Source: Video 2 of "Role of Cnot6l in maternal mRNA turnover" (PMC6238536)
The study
The authors made knockout mice lacking Cnot6l, which encodes a deadenylase (an enzyme that removes mRNA poly(A) tails) of the CCR4-NOT complex, and study what the gene does in oocytes, eggs and early embryos.

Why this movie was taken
It is one of two representative recordings comparing preimplantation development of embryos from eggs of Cnot6l−/− and Cnot6l+/− littermate females. Eggs were fertilized in vitro with wild-type C57BL/6J sperm for 5 h; zygotes with two pronuclei were then selected and cultured side by side in KSOM medium at 37°C under 5% CO2 in a PrimoVision time-lapse system. Layout: 16 labelled wells, E1 to E16, in a 4 × 4 grid. E1–E5 hold embryos from Cnot6l−/− eggs; E6 is left empty as a separator; E7–E16 hold embryos from Cnot6l+/− eggs. Images are greyscale, with no fluorescent marker described. The acquisition setting was one image every 15 min, with time zero at the start of recording; no clock or scale bar is visible in the frames supplied.

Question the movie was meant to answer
How do embryos from the two kinds of egg compare in the timing and outcome of preimplantation development?

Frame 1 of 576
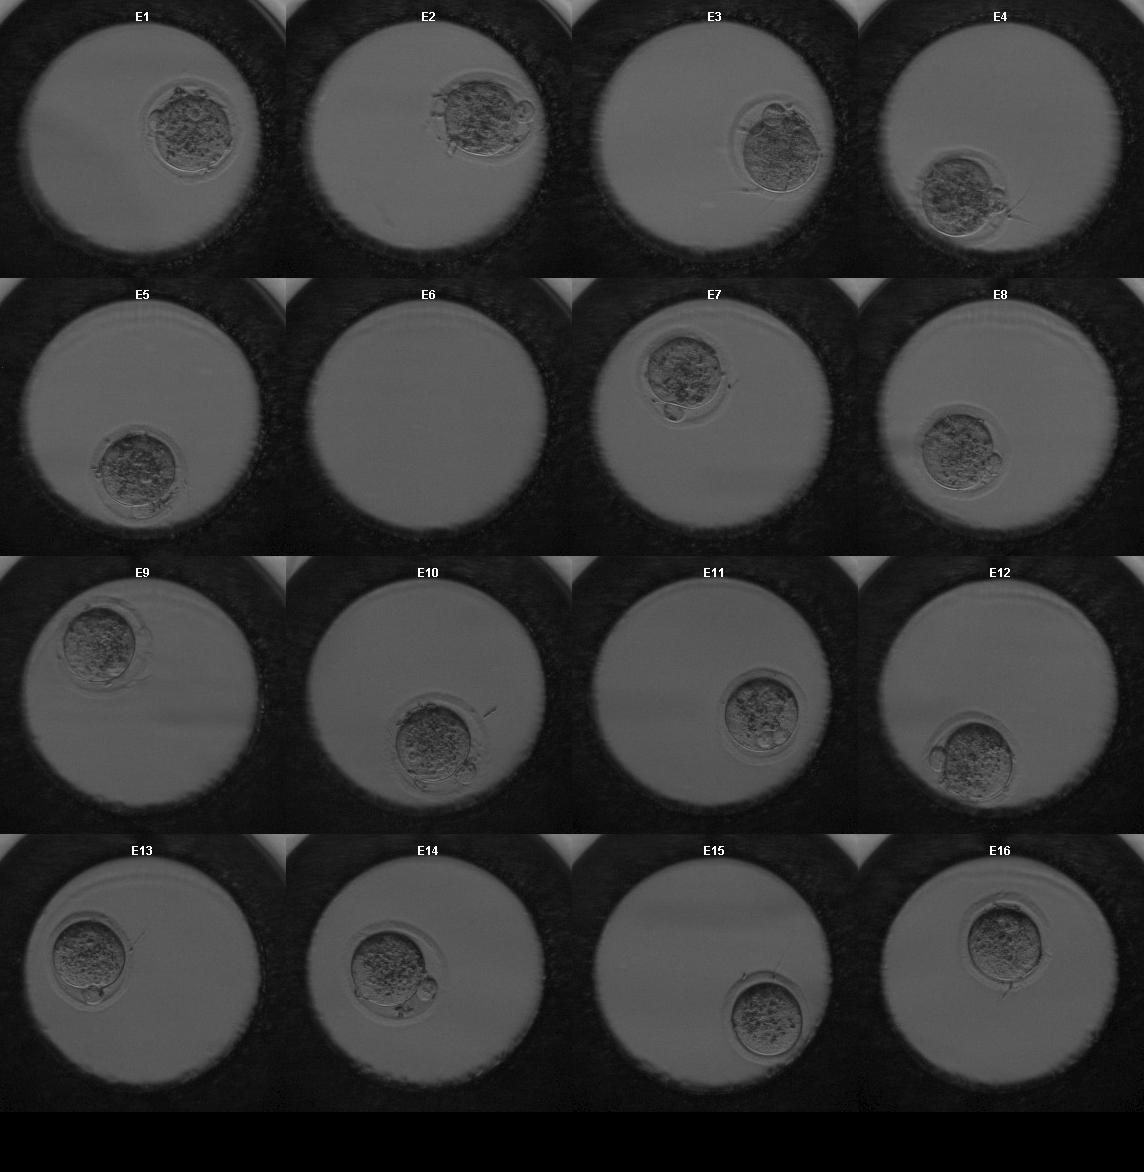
Each occupied well holds a one-cell mouse embryo still running on what the egg stored. The zygote sits inside the zona pellucida, a glycoprotein shell, with polar bodies, the small cells that carry away surplus chromosomes in meiosis. Maternal mRNAs and proteins drive the first cell cycle. Those mRNAs are cleared from oocyte maturation onward, while the embryonic genome switches on weakly in the late zygote and strongly at the two-cell stage. CCR4-NOT helps the clearance by shortening poly(A) tails, and CNOT6L is one of its deadenylases. Because wild-type sperm supply a working Cnot6l copy, E1–E5 test mainly a maternal effect: whether an egg made without CNOT6L, probably with some transcripts persisting too long, cleaves and forms a blastocyst on the same schedule as E7–E16.

At time zero, more than 5 h after insemination, all 15 embryos are undivided, with granular cytoplasm. Polar bodies bulge beside the cell in E7, E12 and E14, showing that meiosis has progressed, and thin filaments at the zona of E4 and E13 are probably leftover sperm. Pronuclei, used for selection, are not clearly resolved; pale round bodies in E11 could be pronuclei or overlying polar bodies. E1 and E2 have rougher outlines, but the two groups share the same stage.

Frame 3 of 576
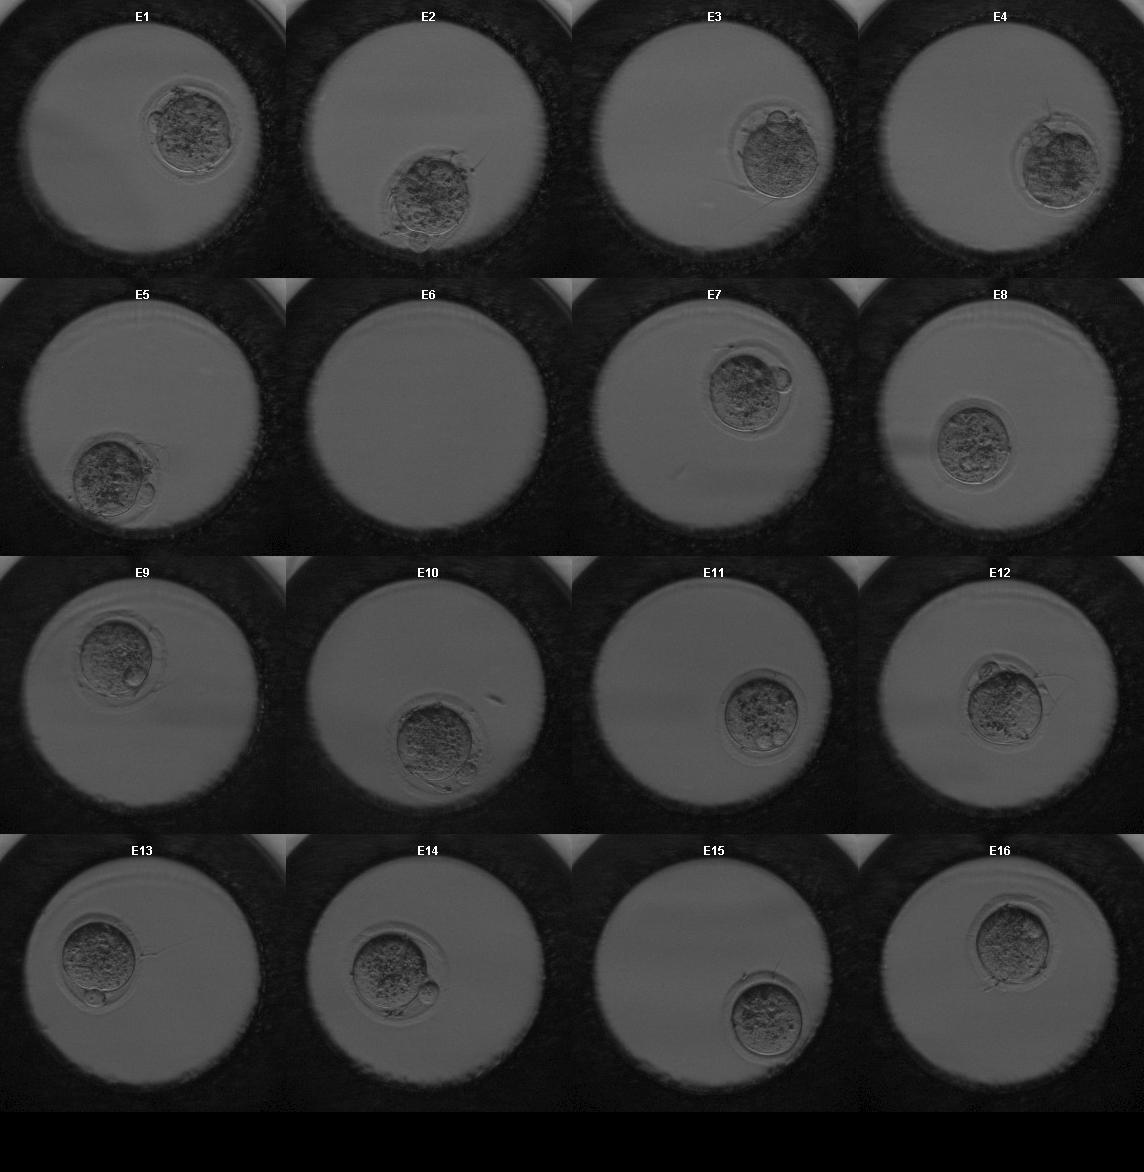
All 15 zygotes remain in the first cell cycle: none has a cleavage furrow after these 30 minutes. Mouse zygotes at this stage typically keep two separate pronuclei while they replicate their DNA, so replication is probably under way or near, though it cannot be seen here. An interval this short cannot reveal a maternal CNOT6L effect, and both groups stay in step.

The striking change is that whole embryos roll and drift. In E7 the polar body and the material on the zona swing around together, keeping their spacing, so the embryo turns as a unit and the polar body is not migrating over the cell. E2, E4 and E12 also move far, while E11 and E15 hardly do. Sperm still beating on the zona could drive this, since E4 and E12 carry filaments, but settling or medium currents after loading could contribute. Rolling probably also explains the round body now seen over E9 and the loss of E8's side bulge.

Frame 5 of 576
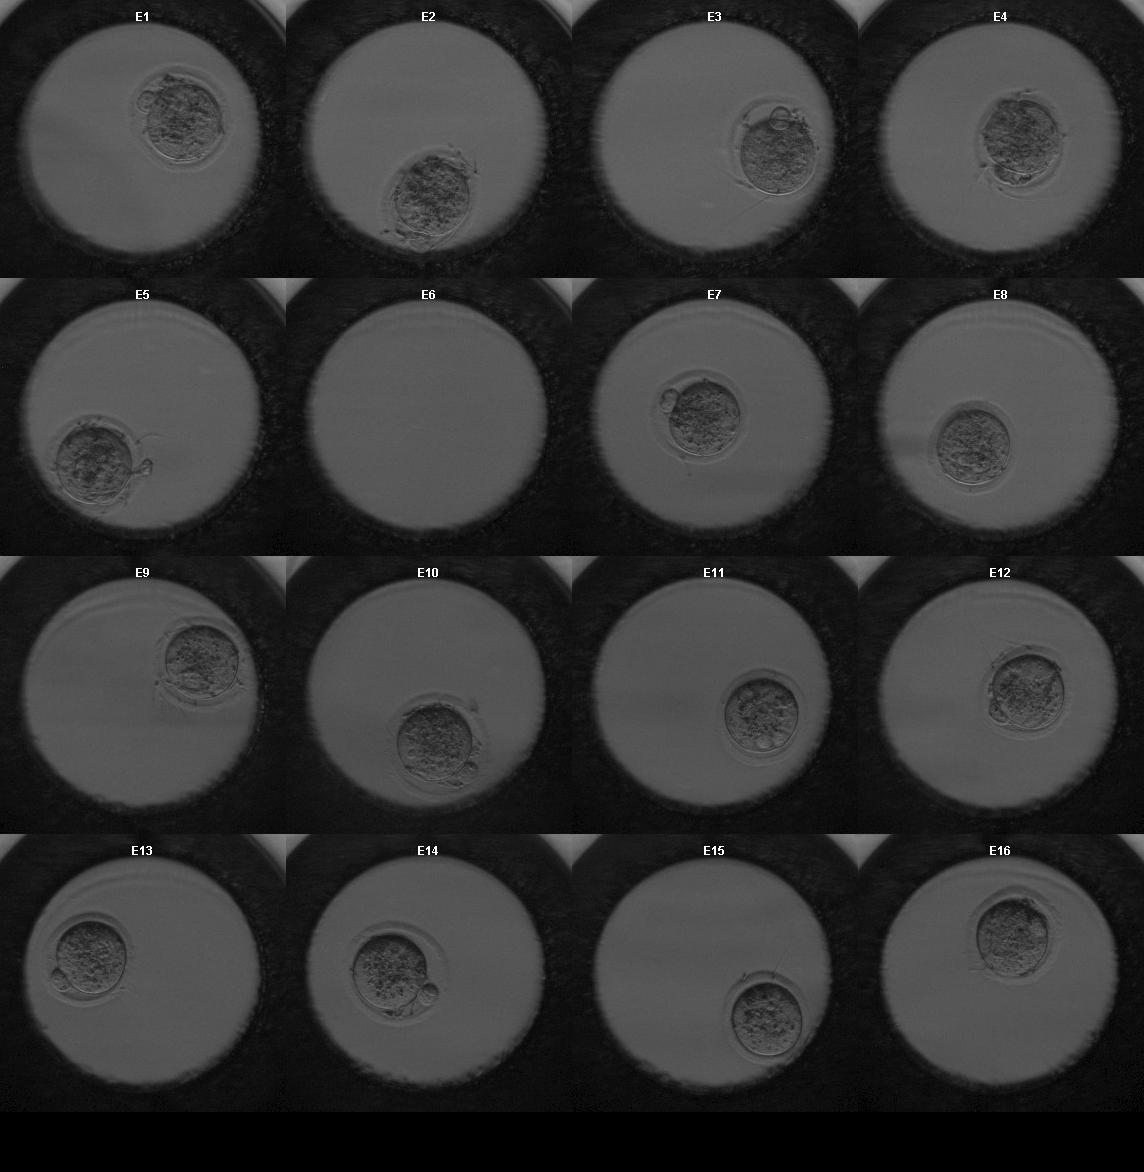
All 15 zygotes are still in their long first interphase, with no cleavage furrow about an hour into recording, so *Cnot6l−/−* and *Cnot6l+/−* eggs still cannot be told apart by timing.

The embryos keep being turned inside their zonae, and the pattern helps with the cause. E9 crosses its well and E7's polar body ends up on the opposite side, with most of that movement in the last 15 minutes, while E10, E11, E14 and E15 stay put. Settling should fade, and a dish-wide current should move neighbours together, so a local push, probably from motile sperm on the zona, fits better. Currents within single wells remain possible. Filaments alone do not predict motion: E3 carries them yet hardly moves, perhaps because its sperm are immotile.

E11, holding still, keeps two pale bodies near its edge. Pronuclei normally move toward the centre over hours, so their later position may help separate them from overlying polar bodies.

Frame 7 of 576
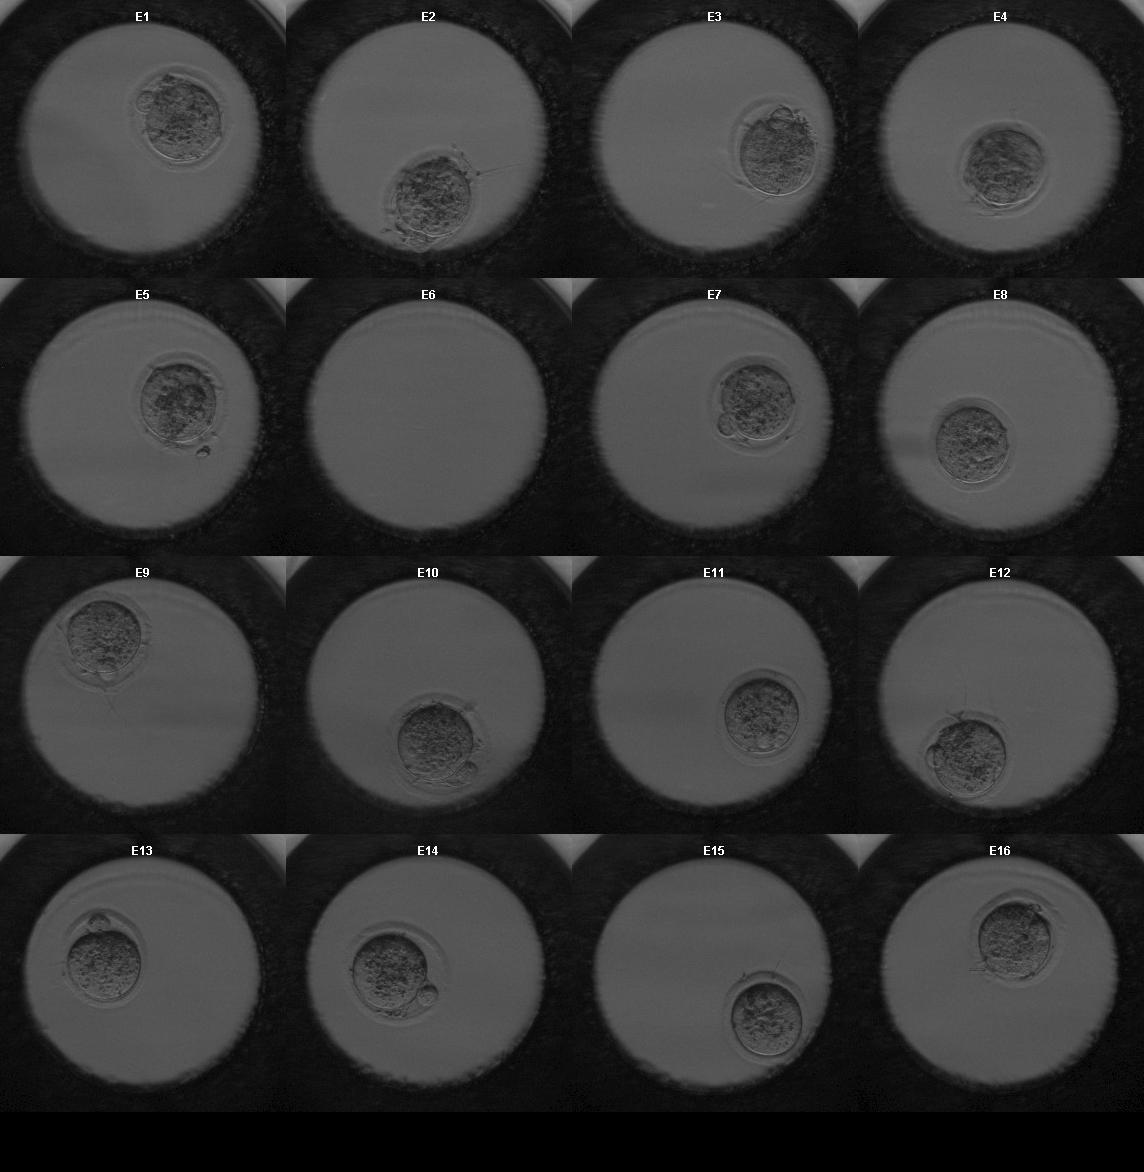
All 15 zygotes are still in the first cell cycle about 1.5 h into recording, with no cleavage furrow in either group, so timing still says nothing about maternal CNOT6L.

Embryos from both kinds of egg keep being pushed around, so the movement is not a genotype trait. E7 is carried one way across its well and then back, and E4 also reverses direction; E5 and E9 cross theirs within the first 15 minutes and then move much less. Such reversals and bursts argue further against settling and fit intermittent pushing by zona-bound sperm, although no beating can be resolved at this interval. E13 turns through more than a third of a revolution within 15 minutes, with little travel, carrying its polar body from the lower flank to the top. E2 has a filament projecting from its zona yet barely moves, perhaps because it is lodged against the wall or its sperm have stopped.

In E11, only one of the two pale bodies remains clear. It has not moved toward the centre, and a slight roll or focus change could hide the other, so their identity stays open.

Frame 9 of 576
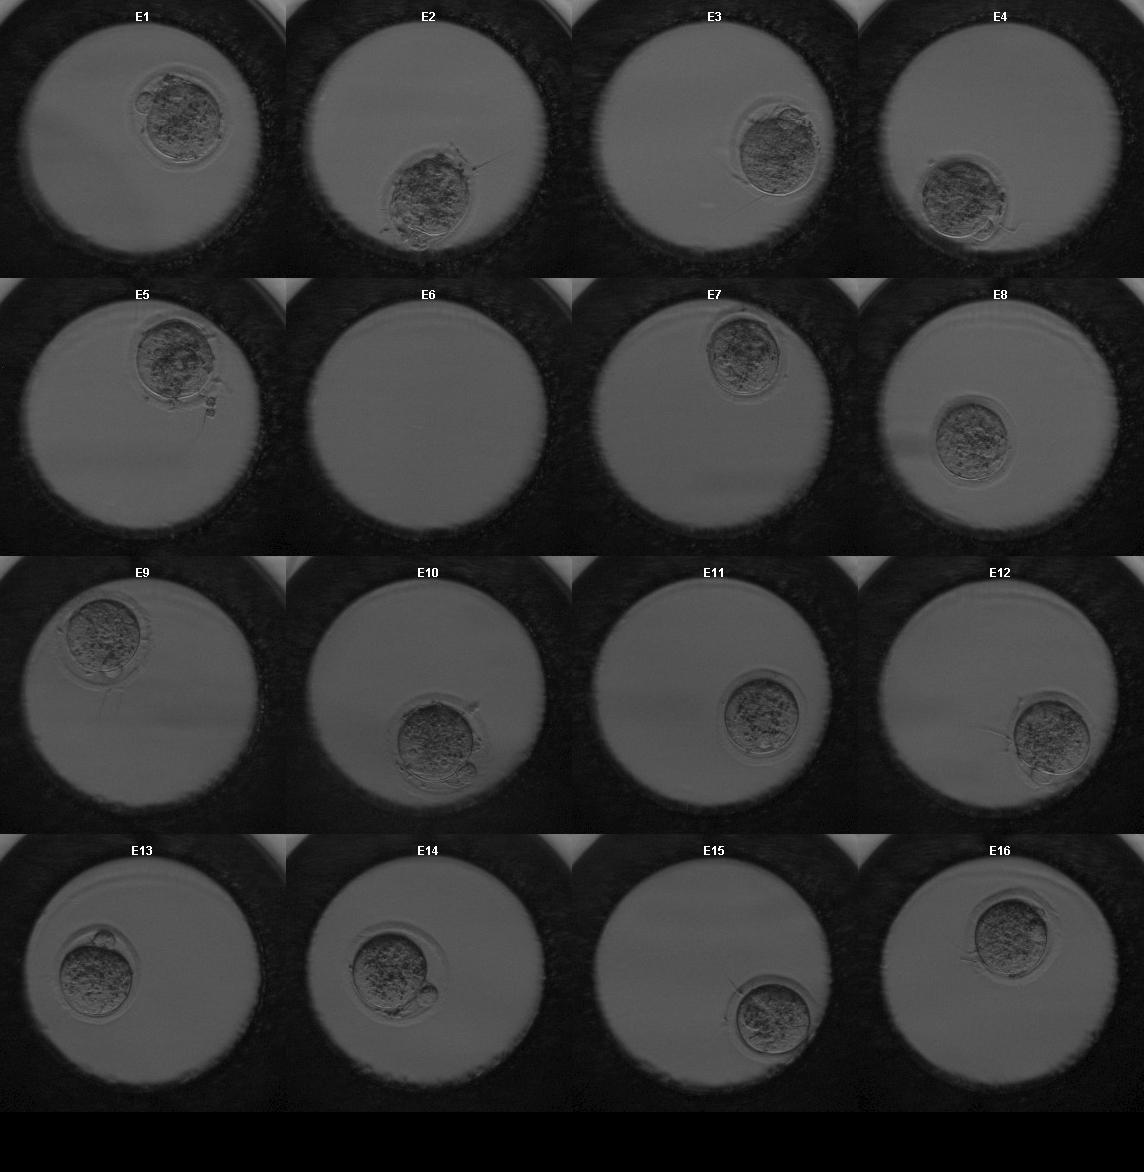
All 15 zygotes remain undivided about 2 h into recording, as expected hours before a normal first cleavage, so the two groups are still in step.

The continuing motion gives firmer support to pushing by sperm. Bound sperm have their heads at the zona and tails outward, so beating should drive an embryo away from its tails. E9, E12 and E15 now lie near the wall with filaments projecting from the opposite side, and E5 moves away from its trailing filament. E12 crosses its well and returns partway, its filaments reorienting as it turns, while E4 reaches one wall and then the other. The dark wall could hide filaments on its side, so this is suggestive only. E2 may likewise be held against the wall by its sperm rather than inactive.

E7's polar body swings to the top, then leaves the outline, probably by rolling over or under the cell. Its slightly oval profile probably reflects the new viewing angle, not early cytokinesis.

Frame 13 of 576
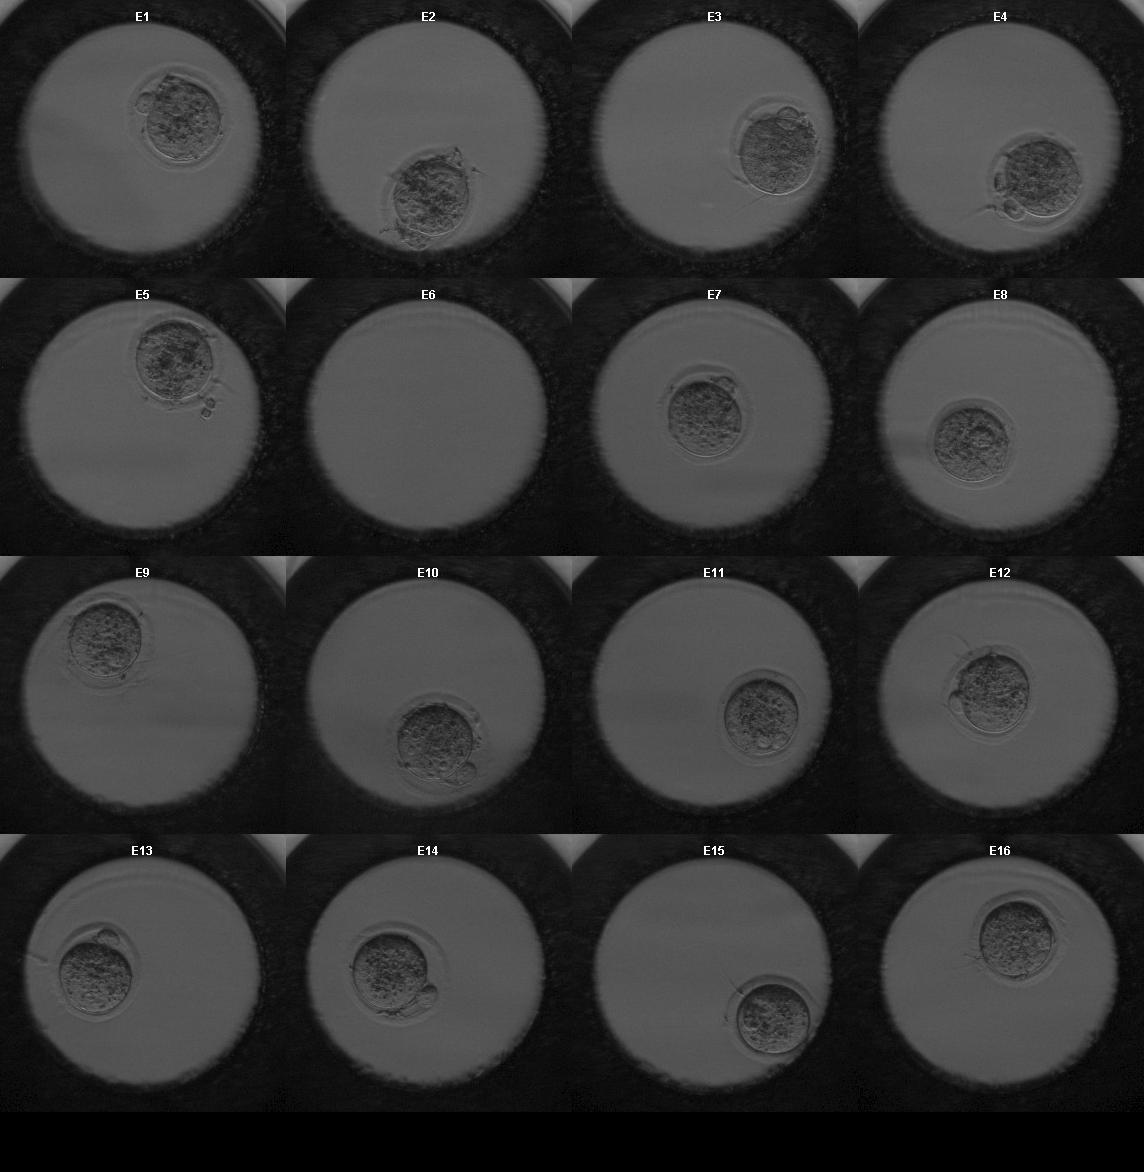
All 15 zygotes are still in the first cell cycle about 3 h into recording. None has cleaved, so the loss of maternal CNOT6L has produced no visible timing difference.

E4 adds to the case for sperm pushing. It crosses the open well with a filament trailing beneath it, then moves to the opposite side with filaments on its rear flank. This happens away from the wall, so hidden tails are less of a concern there. E12 fits less neatly: it leaves the wall and its filaments reorient as it turns, so rotation or local flow may also contribute. E7 looks round again and its polar body has reappeared, supporting rolling rather than early cytokinesis as the cause of its oval profile.

E8 stays nearly in place while a round body shifts around its face between images. Rolling of an overlying polar body explains this better than pronuclear migration. E11's two pale bodies are both visible again, still near the edge; this weakly favours polar bodies, although peripheral pronuclei remain possible.

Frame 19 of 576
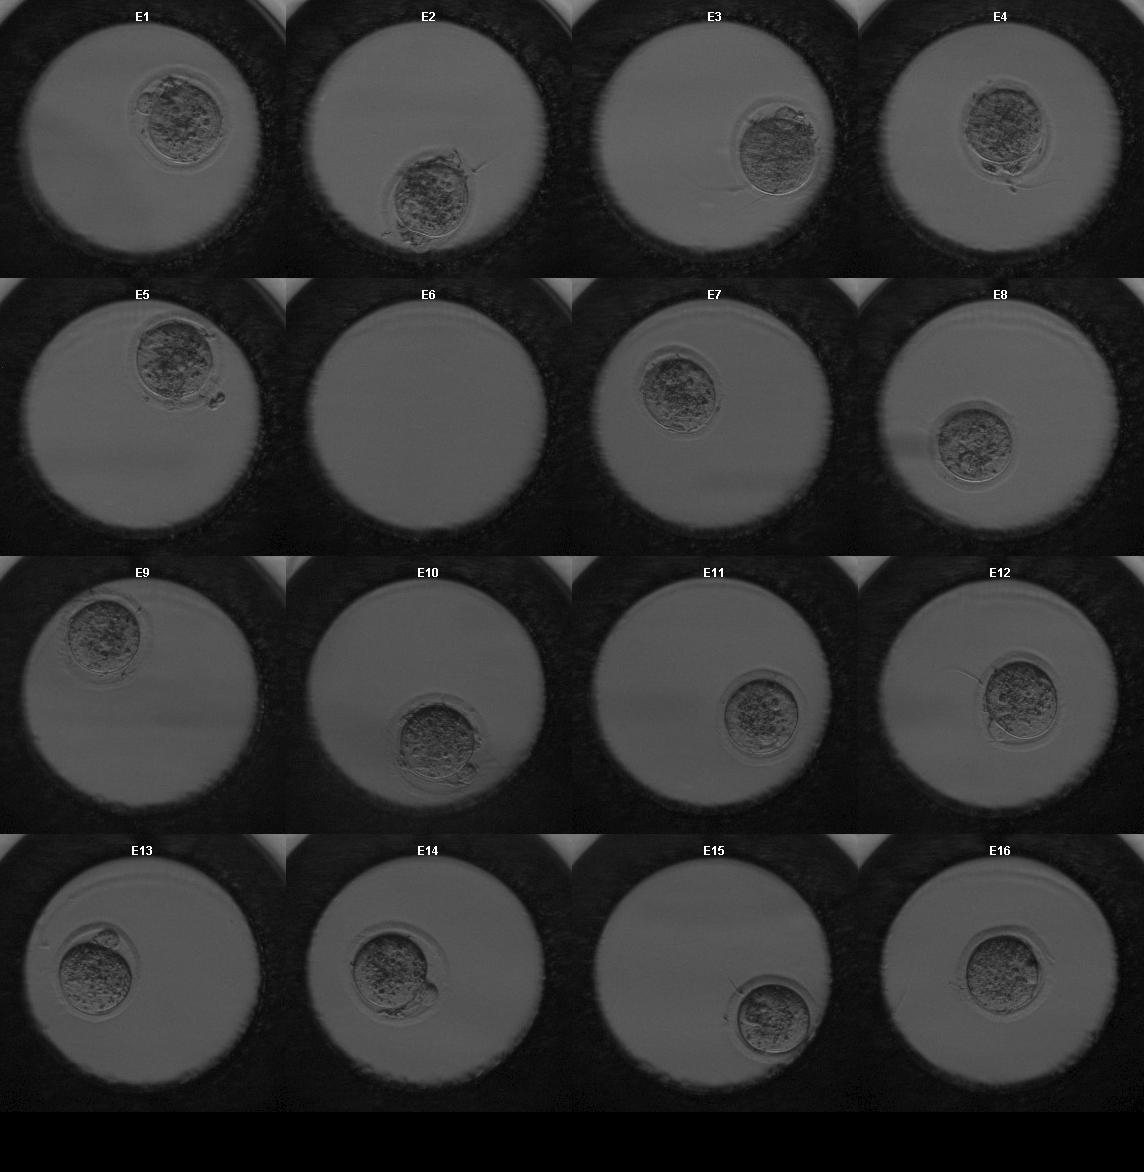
All 15 zygotes remain in the first cell cycle about 4.5 h into recording, with no cleavage furrow in either group. Replication or preparation for mitosis is probably continuing inside, but neither can be seen, and maternal loss of CNOT6L has not visibly changed timing.

E4 and E7 keep being carried around their wells, and E16, steadier for most of the interval, moves toward the centre during the last half hour, so the driving force has not faded. E4's last upward shift again leaves filaments trailing, as pushing by sperm predicts. E3's filament changes position while its embryo stays by the wall, which weakens my earlier idea that its sperm are immotile; they may be holding it there.

E7 looks oval again with its polar body out of view, without a furrow, so rolling still fits. E11's paired edge bodies are no longer evident, and a round body lies farther inside. That could be a pronucleus moving inward or an overlying polar body after a slight roll, so the earlier lean toward polar bodies is weaker.

